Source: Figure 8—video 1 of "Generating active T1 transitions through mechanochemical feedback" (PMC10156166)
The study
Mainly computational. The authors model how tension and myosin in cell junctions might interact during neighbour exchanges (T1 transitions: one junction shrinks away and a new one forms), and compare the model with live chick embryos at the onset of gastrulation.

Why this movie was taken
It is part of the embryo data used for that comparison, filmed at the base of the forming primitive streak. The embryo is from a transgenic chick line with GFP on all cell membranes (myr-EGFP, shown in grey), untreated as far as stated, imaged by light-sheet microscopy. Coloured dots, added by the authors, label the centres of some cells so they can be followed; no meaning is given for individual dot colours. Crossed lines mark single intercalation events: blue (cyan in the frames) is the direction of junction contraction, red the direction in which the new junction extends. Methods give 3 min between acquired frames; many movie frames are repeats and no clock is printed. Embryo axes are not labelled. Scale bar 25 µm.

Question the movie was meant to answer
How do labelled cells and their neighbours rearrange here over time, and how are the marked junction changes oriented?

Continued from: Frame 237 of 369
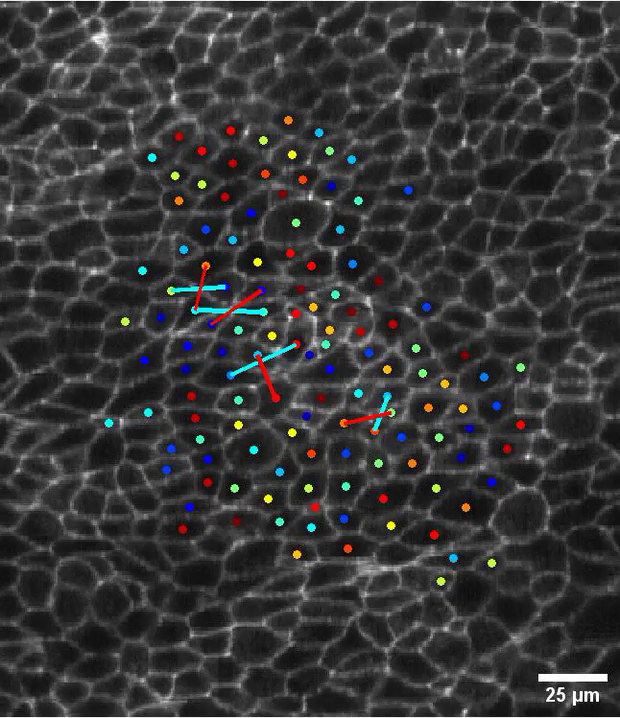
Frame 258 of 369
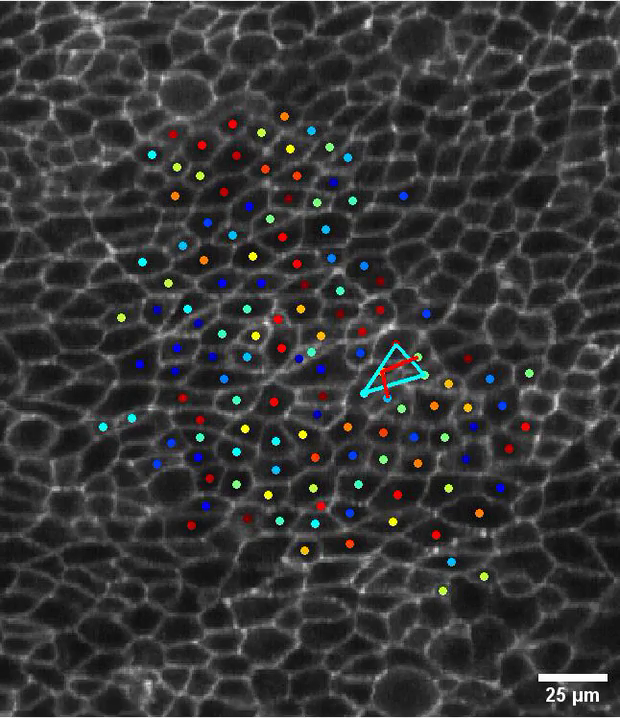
The epiblast pairs continuing intercalation with four labelled divisions, and these no longer share one orientation. The swollen cell toward the narrow end divides about 10° from the contraction axis last marked on it. One daughter lies about 7–8 µm nearer the intended partner than the mother had been, and the flanking pair had already parted by 3–4 µm as the cell rounded. A cell in the broad region does much the same: a daughter lands about 6 µm nearer its partner and the flanking pair parts by 2–3 µm. Two other divisions, between narrow end and crowded centre, run steeply or across the favoured axis, so divisions are only loosely aligned with contraction. One daughter immediately joins a six-cell set of coupled exchanges, in which a central cell parts from two neighbours as three others converge.

Most earlier exchanges proceed, with closures of up to 3 µm and separations of 2–5 µm. The patch narrows 2–3% near both ends but widens 3–6% at its broad level, beside two of the divisions and a swollen outside cell. It still lengthens by about 2%. The crowded central cells all persist, arguing against ingression so far.

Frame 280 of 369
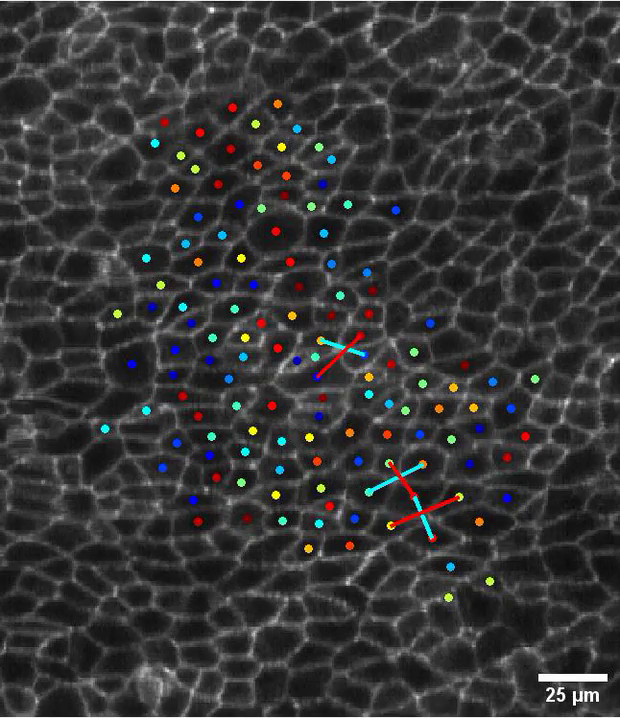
The epiblast now converts intercalation into shape change more efficiently, with no labelled cell seen to divide. The patch lengthens by about 4% and narrows by about 3% overall, most at one end, where three successive T1s contract along the favoured axis, closing and parting by 2–5 µm. This supports the idea that aligned divisions had been offsetting narrowing, although an unlabelled cell just outside this end divides without preventing it. The broad level keeps or slightly gains width.

The six-cell set largely resolves: its central cell parts from its neighbours by up to about 5 µm as the surrounding cells converge, by about 6 µm in one case. Further exchanges follow through shared cells, so this cluster also resolves stepwise.

In another marked group, the extending pair parts by about 4 µm, yet the contracting pair does not close. One contracting cell swells, probably for mitosis, and may be wedging its neighbours apart.

Eight of twelve new contraction axes fall within about 36°. Three steep exceptions share the opposite flank, where one closes and parts by 4 µm, probably opposing narrowing there.

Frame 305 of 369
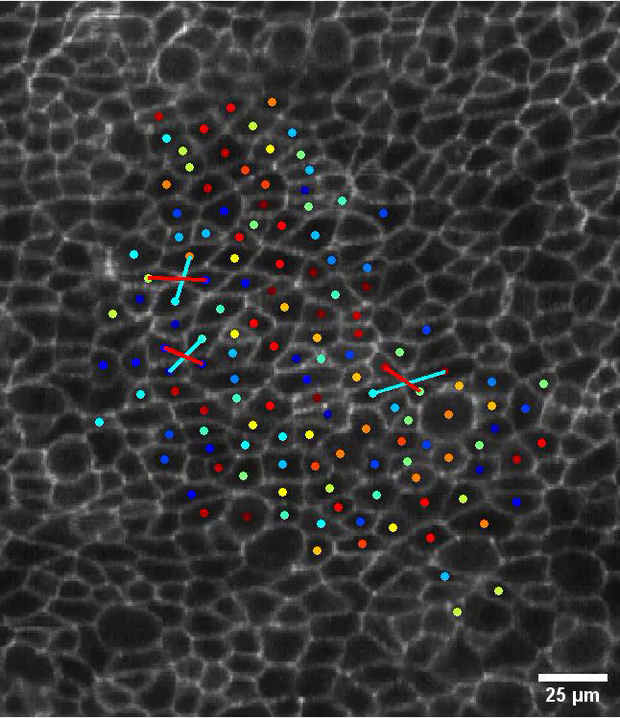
The epiblast resumes division as five labelled cells divide, with axes within about 35° of one another and around the favoured contraction axis. The swollen cell toward the narrow end leaves daughters about 16 µm apart. In the broad region, a dividing cell leaves a daughter about 9 µm nearer its marked partner than the mother had been, as the flanking pair parts by about 6 µm. Another large cell there brings a daughter about 7 µm nearer its partner, and a mid-patch division brings one about 5 µm nearer a cell it is then marked with. Cell separation probably assists these exchanges, unequally.

T1s continue away from these divisions: two contracting pairs close by about 3 and 5 µm and their extending pairs part by 3–4 µm, with three cells from one joining another event. Contraction axes loosen, only seven of twelve falling within about 40°.

The patch still lengthens by about 3% and narrows by 2–3% overall. Its far narrow end slims most, but levels with dividing cells hold their width or widen. Divisions thus probably offset narrowing locally without stopping overall extension.

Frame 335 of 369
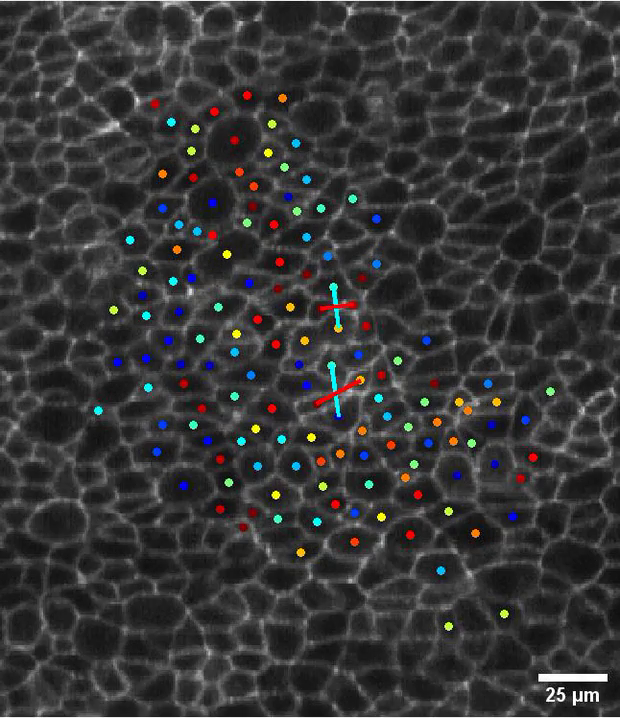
The epiblast divides at its highest rate so far, and division helps some cells pass between others. Seven labelled cells divide. Four do so within about 15° of a contraction axis marked on them shortly before, each placing a daughter about 4–10 µm nearer the intended partner than the mother had been. In the clearest case, on the broad flank, a cell marked twice with the same partner divides almost exactly along that axis; its daughters lie about 15 µm apart and its second flanking pair has parted by about 8 µm. The other three include two toward or just below the narrow end, so division is not confined to the broad region.

Two earlier exchanges finish like T1s, closing by 5–7 µm and parting by about 3 µm. In a third, both pairs draw closer, probably compressed by a swelling neighbour. At the narrow end, two cells round up, probably for mitosis; one closes by about 4 µm on its partner as its flanking pair parts.

Contraction axes keep the usual bias at first, but four of the last five depart from it. Central cells switch partners repeatedly with little net movement. Overall the patch lengthens by only 1–2% and narrows by about 2%, so extension slows as divisions accumulate.

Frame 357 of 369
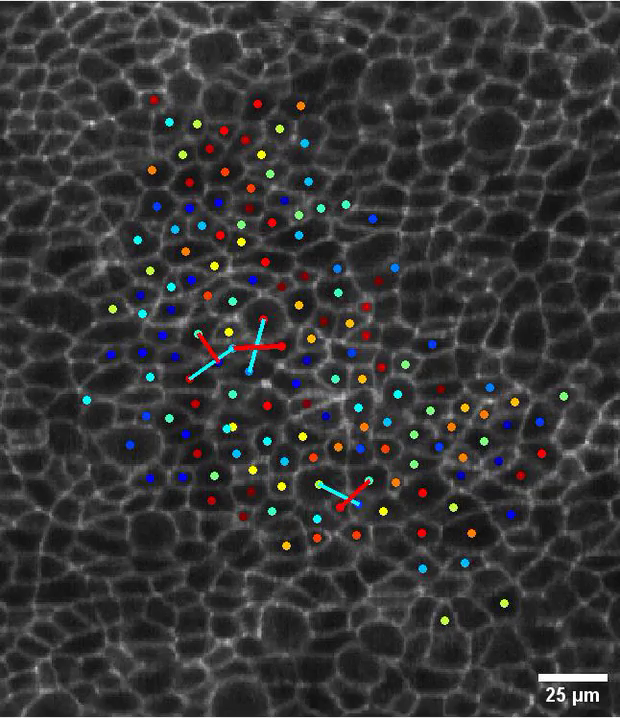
The epiblast keeps dividing at a high rate, and the patch's extension stalls or partly reverses. Six more labelled cells divide, including both cells that rounded up at the narrow end, leaving daughters about 11–15 µm apart. Four division axes lie within about 15° of one another, near the formerly favoured contraction axis, and the other two lie to either side of it, so daughters probably add width there.

T1s now contribute to the same change. The two steep exchanges marked earlier both finish, closing by about 3–4 µm and parting by 4–5 µm. Eight of fourteen new contraction axes are also steep, continuing the departure from the earlier bias, while the rest scatter. Three linked events near one margin again share cells.

Along its original extension direction the tissue shortens by about 3%, and it widens by 4–5% across it. Most of this happens before a brief focus loss, so it is not produced by that interruption. Mitotic pushing could be reorienting junction tension, although changing tissue-scale forces could redirect divisions and exchanges together.

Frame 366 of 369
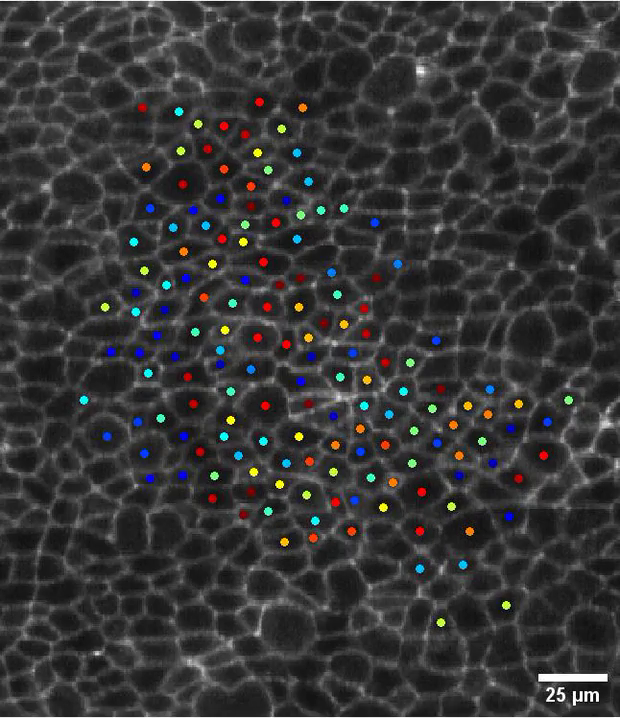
The epiblast continues to couple division with exchange, but the coupling depends on orientation. In one marked event, the contracting cell divides within about 5° of the contraction axis. One daughter lies about 8 µm nearer the intended partner than the mother had been, and the flanking pair parts by about 6 µm, so cell separation probably drives much of that exchange. In another, the contracting cell divides roughly along the extension axis; the nearer daughter gains only about 3 µm and the flanking pair parts by under 2 µm. A third labelled cell at the flank divides, leaving daughters about 15 µm apart.

A T1 without division closes by about 4 µm and parts by nearly 2 µm, then passes three cells to another event. Four of six new contraction axes fall within about 20°, near the formerly favoured direction, so its loss was probably temporary.

The patch still widens by 2–4% at several levels with almost no lengthening. Intercalation therefore does not yet outweigh division and probable stretching. The crowded centre shows no clear ingression.

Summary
The chick epiblast is an epithelium whose cells change neighbours while staying joined. In other chick studies, actomyosin cables drive directional intercalation, and mesendoderm divisions at streak onset line up across the head–tail axis [PMC7511600]. Here myr-EGFP shows membranes only, so tension is inferred. The 369 frames hold about 87 distinct images; at the stated 3 min apart they span roughly 4.3 h, or about 0.7 min per movie frame.

From frames 1–65 scattered exchanges move cell centres by about 1–4 µm but hardly change the patch. They are relayed through shared cells and sometimes pass through rosette-like groups. From about frame 82 the patch lengthens and narrows together, by roughly 2% each over successive intervals of about 20 frames, and one end tapers.

About 40 labelled cells divide over the movie, most often from frame 288 onward. Extension slows after frame 305 and partly reverses from frames 335–357. By frame 366 the labelled cells are spread about 30% further along the extension axis. They are about 20% more compact across it, with a strongly narrowed end and a widened broad level.

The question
Largely answered for orientation. Labelled cells stay one coherent patch but repeatedly swap neighbours, singly, in chains or through multicellular groups (frames 10, 31, 48, 155, 258–280). Of about 156 marked contraction axes, two-thirds lie within 30° of one direction and about one in eight lies nearly perpendicular to it. The perpendicular ones dominate only in frames 335–357. The bias is therefore statistical.

Tracked cells narrow along an axis about 10° from that preferred contraction direction (frames 1, 155, 258, 366), so the exchanges and the tissue shape change agree. In the companion movie from in front of the streak, a similar number of marked contractions shows no preferred direction, so the bias is regional. Division and probable stretching also contribute. The movie does not measure myosin or tension, only marked events were scored, and the embryo axes are unlabelled.

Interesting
1. Dividing cells are often already in marked exchanges. In 23 of 37 labelled divisions up to frame 348, the mother had been one of a contracting pair within the previous 30 frames or so (about 20 min). None was found in an extending pair. Most divided close to that axis (median 12° off; frames 121, 172, 335), though not all (frames 82, 258). About five in six divisions also lie within 30° of the tissue's preferred contraction axis. A shared tissue axis therefore explains some of the match, though the match is closer than random pairing gives. Mitotic rounding and separation may complete exchanges without junction shrinkage alone. I am confident of the association but not of cause, since tension could orient both. Blocking mitosis, or rotating spindles, while imaging myosin would test it.

2. Exchanges run in chains and local bursts, including a late burst nearly perpendicular to the usual axis (frames 48, 194, 335–357). One exchange may redistribute tension to adjacent junctions. I am confident that cells are shared between events, and less so that one event triggers another. Comparison with randomised event timing, plus laser cuts of single junctions, would test this.

3. Small cells crowd around bright central membranes, yet no labelled cell is seen to leave the surface in the whole movie (frames 194–366). They could be constricting apically, preparing to ingress, or merely compressed. Persistence for about 2 h argues against rapid ingression. Imaging in depth with myosin and basement-membrane markers would distinguish these.

